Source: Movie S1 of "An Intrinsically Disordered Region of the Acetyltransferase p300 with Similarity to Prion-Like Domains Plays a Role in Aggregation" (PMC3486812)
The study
The authors ask where p300 is found in cultured mammalian cells when the proteasome, which degrades ubiquitinated and misfolded proteins, is blocked, and which part of p300 determines this. They use fixed-cell staining, deletion constructs and live imaging.

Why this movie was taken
It adds a time course to fixed-cell images of the same construct. Cells were transfected with red fluorescent protein (DsRed) fused to a C-terminal fragment of p300 that the authors call PSPD, then treated with 5 µM MG132, a proteasome inhibitor. The single greyscale channel shows only this fusion protein; brighter means more of it, and untransfected cells are not visible. Widefield time-lapse, 40x lens, 37°C, 5% CO2; stated as one image every 15 min for 16 h. The file has more distinct frames (about 149) than that implies, so it may hold more than one sequence or use a different interval. The cell line, scale and delay after adding MG132 are not given; no clock or labels are visible in the frames seen.

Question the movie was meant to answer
How is the tagged p300 fragment distributed within a cell during MG132 treatment, and does this change over time?

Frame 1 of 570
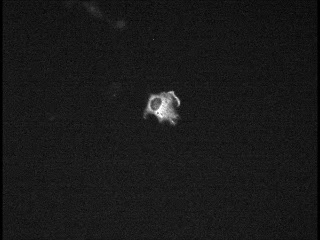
This cell is making a DsRed-tagged C-terminal piece of p300 while MG132 blocks its proteasomes. Full-length p300 normally works mainly in the nucleus, where it acetylates histones and transcription factors. Proteasomes normally clear ubiquitinated and misfolded proteins. When they are blocked, many cell types carry small aggregates along microtubules by dynein to the centrosome, building a single juxtanuclear deposit, the aggresome. The experiment asks whether this p300 fragment stays dispersed or gathers into such a body.

At this point the fragment is spread through the cytoplasm and largely kept out of the nucleus, which stands out as a dim oval set to one side of the cell. Some of the weak signal over the nucleus probably comes from cytoplasm above and below it, since this is widefield. The fusion is most abundant beside the nucleus, but that region grades smoothly into the rest and may simply be thicker cytoplasm; no discrete aggregate is evident. Small round compartments near the nucleus exclude the protein and are probably vacuoles or other organelles. The cell is still spread, with ragged extensions and a curved, protein-filled rim that could be a ruffle or a retracting edge. A much dimmer neighbour probably expresses far less fusion protein.

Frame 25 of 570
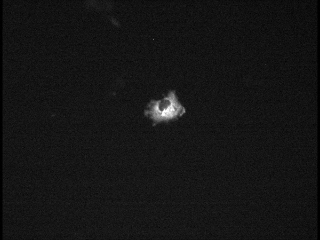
The cell is actively remodelling its edge while the p300 fragment stays cytoplasmic and nucleus-excluded. Thin, protein-poor sheets with fusion-rich rims form on one side after another, and by now fuller cytoplasm occupies the side where the latest large sheet had spread. This supports the ruffle reading of the first rim: these are probably actin-driven lamellipodia whose edges fold or thicken, so the rims need not mean that the fragment binds there. Round, fusion-free compartments seen near one protruding side could be macropinosomes, which ruffles commonly form.

Beside the nucleus, short, fusion-rich streaks appeared, and the fragment is now most abundant in an irregular patch against the notched nuclear margin. That could be early material collecting near the centrosome, with the nucleus deforming around it. Thick or folded cytoplasm overlapping the nucleus would look similar in widefield, and the patch still merges into surrounding cytoplasm, so a discrete aggresome is not established. Continued spreading and protrusion argue against overt proteotoxic collapse so far.

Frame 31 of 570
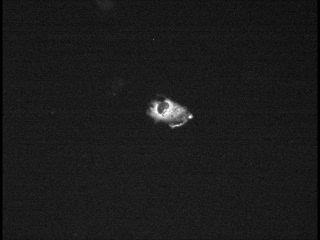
The cell is redirecting its protrusion, and the fragment is redistributing with the cytoplasm rather than condensing beside the nucleus. The irregular juxtanuclear patch has spread into a more even, speckled distribution, with abundant fusion still bordering the nucleus. This weakens my suggestion of early centrosomal collection: much of the patch was probably thick or folded cytoplasm, since a compacting aggresome should persist and sharpen.

The cell has withdrawn its pointed extension near the nucleus and lengthened away from it, pushing out a thin sheet with a wavy, fusion-rich rim, again like a lamellipodial ruffle. A compact, fusion-rich knob now sits at the tip. A folded ruffle or small bleb filled with cytoplasm would explain its sudden appearance; a peripheral aggregate is possible, but its position is wrong for a classical aggresome. Small fusion-poor spots in the cytoplasm are probably vesicles or other organelles. The nucleus remains notched and largely excludes the fragment.

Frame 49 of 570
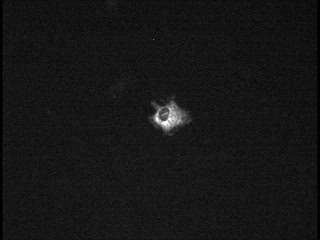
The nucleus is changing shape while the fragment stays cytoplasmic. Its notch has given way to a smoother oval outline crossed by a narrow, fusion-rich bar, which first lay near one margin and then became straighter and more central. The bar is probably cytoplasm caught in a groove or infolding of the nuclear envelope, brought into view as the nucleus reshaped or turned. A filamentous deposit in or over the nucleus is possible and cannot be separated in widefield. A metaphase plate is unlikely, because the nucleus still excludes the fragment, so its envelope appears intact. The streaks I earlier considered early aggregate may have been this same fold.

The cell has withdrawn the ruffle and tip knob, replacing them with short, ragged projections on several sides; the knob's rapid loss favours a fold or bleb over a stable aggregate. Fusion is again most abundant along one side of the nucleus, but as a broad, graded zone dotted with fusion-poor vesicles, not a compact aggresome.

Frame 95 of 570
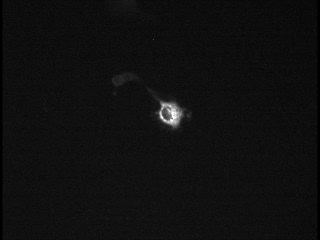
The cell is contracting and thickening while the fragment stays cytoplasmic. It has withdrawn most of its broad sheets and ragged projections, and the fusion now forms a dense collar around the nucleus and a mass beside it, still broken up by fusion-free vacuoles. Thicker cytoplasm in a smaller footprint can explain this enrichment; no single compact aggresome has separated out. The contraction could be early proteasome-inhibition stress or ordinary loss of spreading; the nuclear exclusion persists, arguing against mitotic entry so far.

One projection instead lengthened and thinned into a process pointing toward the dim neighbour, whose own tail reaches back. Contact is possible but unresolved. The neighbour has become clearer, probably as its fusion protein accumulates.

The bar over the nucleus swung progressively round before disappearing. That fits a nuclear-envelope groove turning with a rotating nucleus and then opening, though a filament that dispersed or left focus remains possible. Fusion-rich material now overlaps one nuclear edge, probably overlying cytoplasm.

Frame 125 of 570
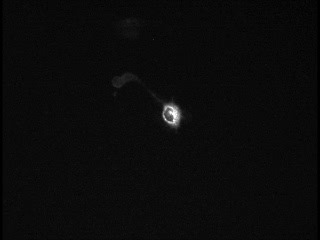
The cell keeps rounding up, and the p300 fragment now shows a more plausible sign of juxtanuclear collection. The overlap I saw at one nuclear edge has persisted and sharpened into a fusion-rich lobe that reaches inward from the thick cytoplasmic mass, making the nucleus look indented. In other cells, aggresomes at the centrosome often dent the nucleus this way, so this could be an early one. The lobe still joins the surrounding cytoplasm, however, and cytoplasm folded over a shrinking cell or filling a nuclear groove would look similar.

The cell has gradually withdrawn its remaining lobes, leaving fine spikes that are probably retraction fibres still attached to the substrate. Its cytoplasmic vacuoles are harder to make out, perhaps hidden by thicker cytoplasm. The fragment still borders the nucleus and is largely excluded from it, so loss of adhesion or proteotoxic stress fits better than mitotic rounding.

The thin process toward the neighbour survives the contraction and now looks nearly continuous with its tail, which suggests an anchored contact, though not cytoplasmic continuity.

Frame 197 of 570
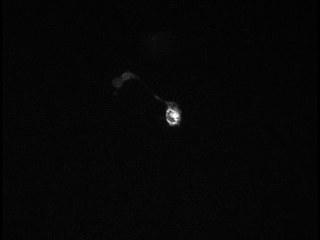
The cell is adding fragment to a perinuclear store, which strengthens the case for juxtanuclear collection. The lobe indenting the nucleus has persisted and broadened into a coarse, fusion-rich mass, while the remaining perinuclear collar has become clumpy. Cytoplasm at the base of the process holds much less fusion than this mass, but it has not been drained: measured against the empty background, which the display darkens as the cell brightens, the outer cytoplasm does not fall, and the whole cell's fusion signal rises by about a third. Continued synthesis with blocked degradation, or slow DsRed maturation, would give such a rise, with the extra fragment going mostly to the perinuclear region. The mass is still irregular and continuous with the collar, so it may be an immature aggresome or several perinuclear clusters rather than one finished body.

The cell shrank mostly early in the interval, losing its fine spikes, then held its size. It keeps the process, which now carries a small fusion-containing swelling, so the cell is probably still anchored there. The neighbour has constricted into two rounded lobes, with fusion more abundant in the one nearer the process; these could be two touching cells or one cell rounding unevenly.

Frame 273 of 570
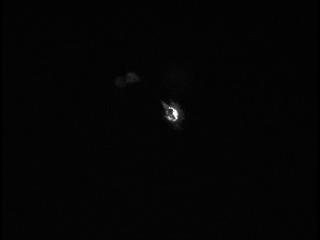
The cell is spreading again, and this gives the best evidence so far that the p300 fragment is being held beside the nucleus. After staying compact for the first half of the interval, it pushed out a thin, ragged skirt. The skirt looks nearly empty only because the perinuclear material has become so dense: relative to the background, it holds about as much fusion per area as the spread cytoplasm did early in the movie. What differs is the partition. The brightest perinuclear material is now more than ten times denser than the skirt, whereas the brightest early cytoplasm was only about twice the cell's typical level. So a dispersed pool persists, while the fragment gained since the start sits mainly in a sharply bounded, clumpy crescent and broken ring around the nucleus. Aggregation or binding to a perinuclear structure would resist redistribution in this way; thin cytoplasm exaggerates the contrast, and blur from the bright ring adds some signal to the skirt.

The mass overlapping the nucleus has flattened into the crescent and the nuclear interior has cleared, so the lobe I took for a denting aggresome was probably partly material stacked over the nucleus by rounding. Respreading also shows the contraction was not terminal collapse.

The process filled with fusion, then shortened and broadened into a wedge, its swelling apparently merging into it, while the thread toward the neighbour faded from view, through detachment or extreme thinning.

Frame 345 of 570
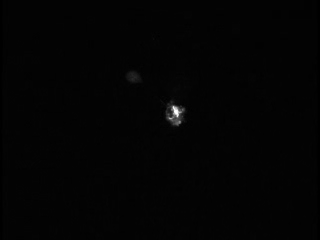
The p300 fragment is concentrating into one dominant mass beside the nucleus, which favours consolidation into an aggresome over scattered perinuclear clusters. The former crescent straightened into a bar along one nuclear side and then shortened by about a fifth, while the opposite collar has become a broken arc. The bar persists as the cell edge changes, as a cohesive deposit would. Clumps joining it, perhaps by dynein transport, would explain this, but turning of the crescent would look similar, and the mass remains irregular. The cell's total fusion signal, relative to background, is still rising, so the bar may also be fed by newly made fragment.

The respreading was brief: the skirt reached its widest just after the last view, the cell then pulled it in, and clumps again overlapped the nucleus before part of it cleared. The cell then put out short, knobby projections, some holding fusion. These could be blebs driven by cortical contraction, possibly from proteotoxic stress, or small ruffles; the cell has not fragmented.

The wedge narrowed to a faint fibre, so my suggestion that the thread had detached was premature. The neighbour's two lobes drew together until only one rounded body is seen. That could be one cell reshaping, or one cell sliding over or under another.

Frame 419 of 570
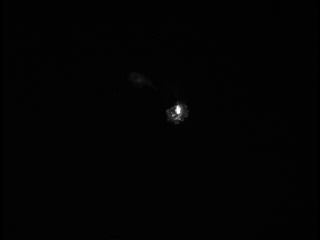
The p300 fragment is now packed into one compact body beside the nucleus, the strongest sign so far of an aggresome. The bar swung slightly while keeping its place, stayed elongated for most of the interval, then shortened by roughly a quarter within a few images, without becoming wider, to form a smooth-sided block. It outlasted every change at the cell edge, as a cohesive deposit should. Consolidation at the centrosome is likely, though a bar tilting toward the viewer would also look shorter at unchanged width. Collection is incomplete: clumps and strands still surround and overlap the nucleus. The cell's total fusion signal no longer rises clearly, so compaction of existing material explains this step better than new supply.

The cell remained compact but restless, extending and withdrawing ragged projections and, briefly, a round fusion-filled lobe, then ending with rounded, fusion-poor lobes with visible rims around its margin. These look more like blebs than ruffles and suggest cortical contractility or stress, without fragmentation. Its fibre toward the neighbour first became clearer, then shortened and disappeared, probably by retraction.

The neighbour elongated and regrew a tail toward this cell. Its fusion signal dimmed modestly, probably largely through thinning, and a small brighter focus now lies beside a dim, nucleus-like oval; it could be an early deposit or simply thicker cytoplasm.

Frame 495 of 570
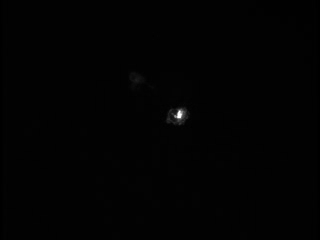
The p300 fragment is now held in one lasting juxtanuclear deposit that is still becoming denser relative to the rest of the cell. The dense body kept its place beside the nucleus while the cell margin changed repeatedly, so a bar merely tilting toward the viewer is a less likely reason for its compactness. Cytoplasm around it looks fainter mainly because the deposit brightens and the display follows it; relative to the empty background, the material outside the deposit shows no clear fall, so draining of the dispersed pool is not demonstrated. The body turned slightly and became knobby again when a smaller clump overlapping the nucleus came to abut it, with a faint strand trailing away. This could be delivery into an aggresome, but rotation could also bring the two into line. The nuclear area is clearer, and fewer bright strands surround it.

The cell kept extending and withdrawing small knobs, probably blebs, then ended with a smoother edge, still intact and without sustained respreading.

The neighbour's tail lengthened, then faded to a short remnant. Its small focus still lies beside the nucleus-like oval, far weaker than this cell's deposit, so an early deposit there remains possible. A second, dimmer body has appeared next to it, which revives the idea that its earlier two lobes were overlapping cells.

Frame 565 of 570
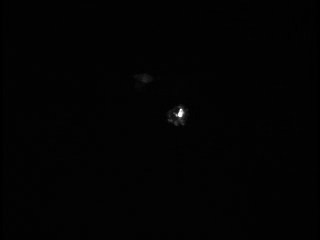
The p300 fragment stays locked in its juxtanuclear deposit, which ends as a tapered body and holds a slightly larger share of the cell's signal than before. The collar has become faint and patchy beside it. Aggregation draining the dispersed pool could contribute, but the fall is modest once the changing display is allowed for, and bleaching or cytoplasmic thinning would do the same. The side clump and its strand stay attached throughout like a short arm. Chance alignment by rotation is therefore less likely, but the arm is not absorbed, so I cannot claim active delivery. In COS-7 cells, aggresomes of an EB1 mutant put out ribbon-like extensions that stay attached to the main body [PMC1090566], so the arm may be part of one cohesive deposit, lying over or in a groove of the nucleus.

The cell keeps remodelling its margin, ending with blunt, fusion-containing lobes on one side, probably blebs, and remains unfragmented.

The neighbour shifted its cell body and became spindle-shaped, brightest at its centre. Its earlier focus may be part of this, but rounding or thickening of the small cell would look the same, and nothing there matches this cell's dense deposit.

Overall, this cell went from dispersed to concentrated fragment, as expected for an aggresome. Proof would need centrosome and vimentin markers, plus untreated and DsRed-only controls, since tetrameric DsRed itself can form aggregates, some aggresome-like, in mouse tissue [PMC5342341].

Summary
Proteasomes normally destroy ubiquitinated and misfolded proteins. When they are blocked, many cells carry aggregates along microtubules to the centrosome and build an aggresome there. In this cell, the p300 fragment began dispersed through a spread, ruffling cytoplasm and was largely excluded from the nucleus (frames 1–49). The cell contracted by about frame 95, reaching roughly half its starting area, and by frame 197 the fragment formed a clumpy perinuclear ring and mass. When the cell briefly respread (frames 254–290), the thin margin held about as much fragment per area as the early cytoplasm, but the perinuclear crescent was more than ten times denser, so much of the fragment was probably no longer freely soluble. The crescent became a dominant bar by frame 345 and a compact juxtanuclear body by about frame 401, which persisted to frame 565 while the cell edge kept changing, probably by blebbing. The cell remained unfragmented. The file holds 97 distinct images, each repeated about six times: 16 h if taken every 10 min, or 24 h at the stated 15 min. Frames 197, 273, 345 and 419 therefore fall near 5.5, 7.7, 9.7 and 11.8 h in the first case, and near 8.3, 11.5, 14.5 and 17.8 h in the second.

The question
The movie answers this partly. Within this one cell, the distribution clearly changes: dispersed cytoplasmic fragment (frames 1 and 49) becomes perinuclear clumps (197), then a dominant bar (345) and one dense juxtanuclear body with a short arm (565). Half the cell's signal occupies about 28% of its area at the start and about 11% at the end. The nucleus never visibly fills with fragment. Each image is rescaled to its brightest point, so the apparent fading of cytoplasm is largely display. Relative to the background, total fusion rises about 2.5-fold by frame 345 and then levels off, while the brightest point rises more than tenfold; concentration is therefore more than shrinkage and accumulation alone, and draining of the soluble pool is not shown. These ratios assume a steady background. Identity as an aggresome, dynein transport and dependence on MG132 or on p300 sequence remain unproven without centrosome and vimentin markers, nocodazole, untreated cells and DsRed-only cells.

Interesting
First, a narrow fusion-rich bar crossed the nuclear area (frame 49), swung round and vanished before the deposit formed. It may be cytoplasm in a nuclear-envelope groove on a rotating nucleus; a filament above the nucleus is possible. Confidence is moderate that it turned, low about its identity. Confocal imaging with lamin and DNA markers would tell.

Second, the cell contracted, respread and contracted again while the fragment accumulated and consolidated. Stress from blocked proteolysis may alternate with recovery of adhesion, and crowding might promote clumping. The shape changes are clear; causality is a guess. Inhibiting ROCK or myosin II, or plating on micropatterns, would test whether contraction is needed.

Third, the dimmer neighbour also gained fusion but showed only a weak focus beside its nucleus-like oval (frames 419–495), never a dense deposit. Aggregation may scale with, or need a threshold of, fragment. Confidence is low, with one small neighbour that may be two overlapping cells and an unknown drug response. Titrated expression, with single-cell intensity plotted against deposit onset, would test it.

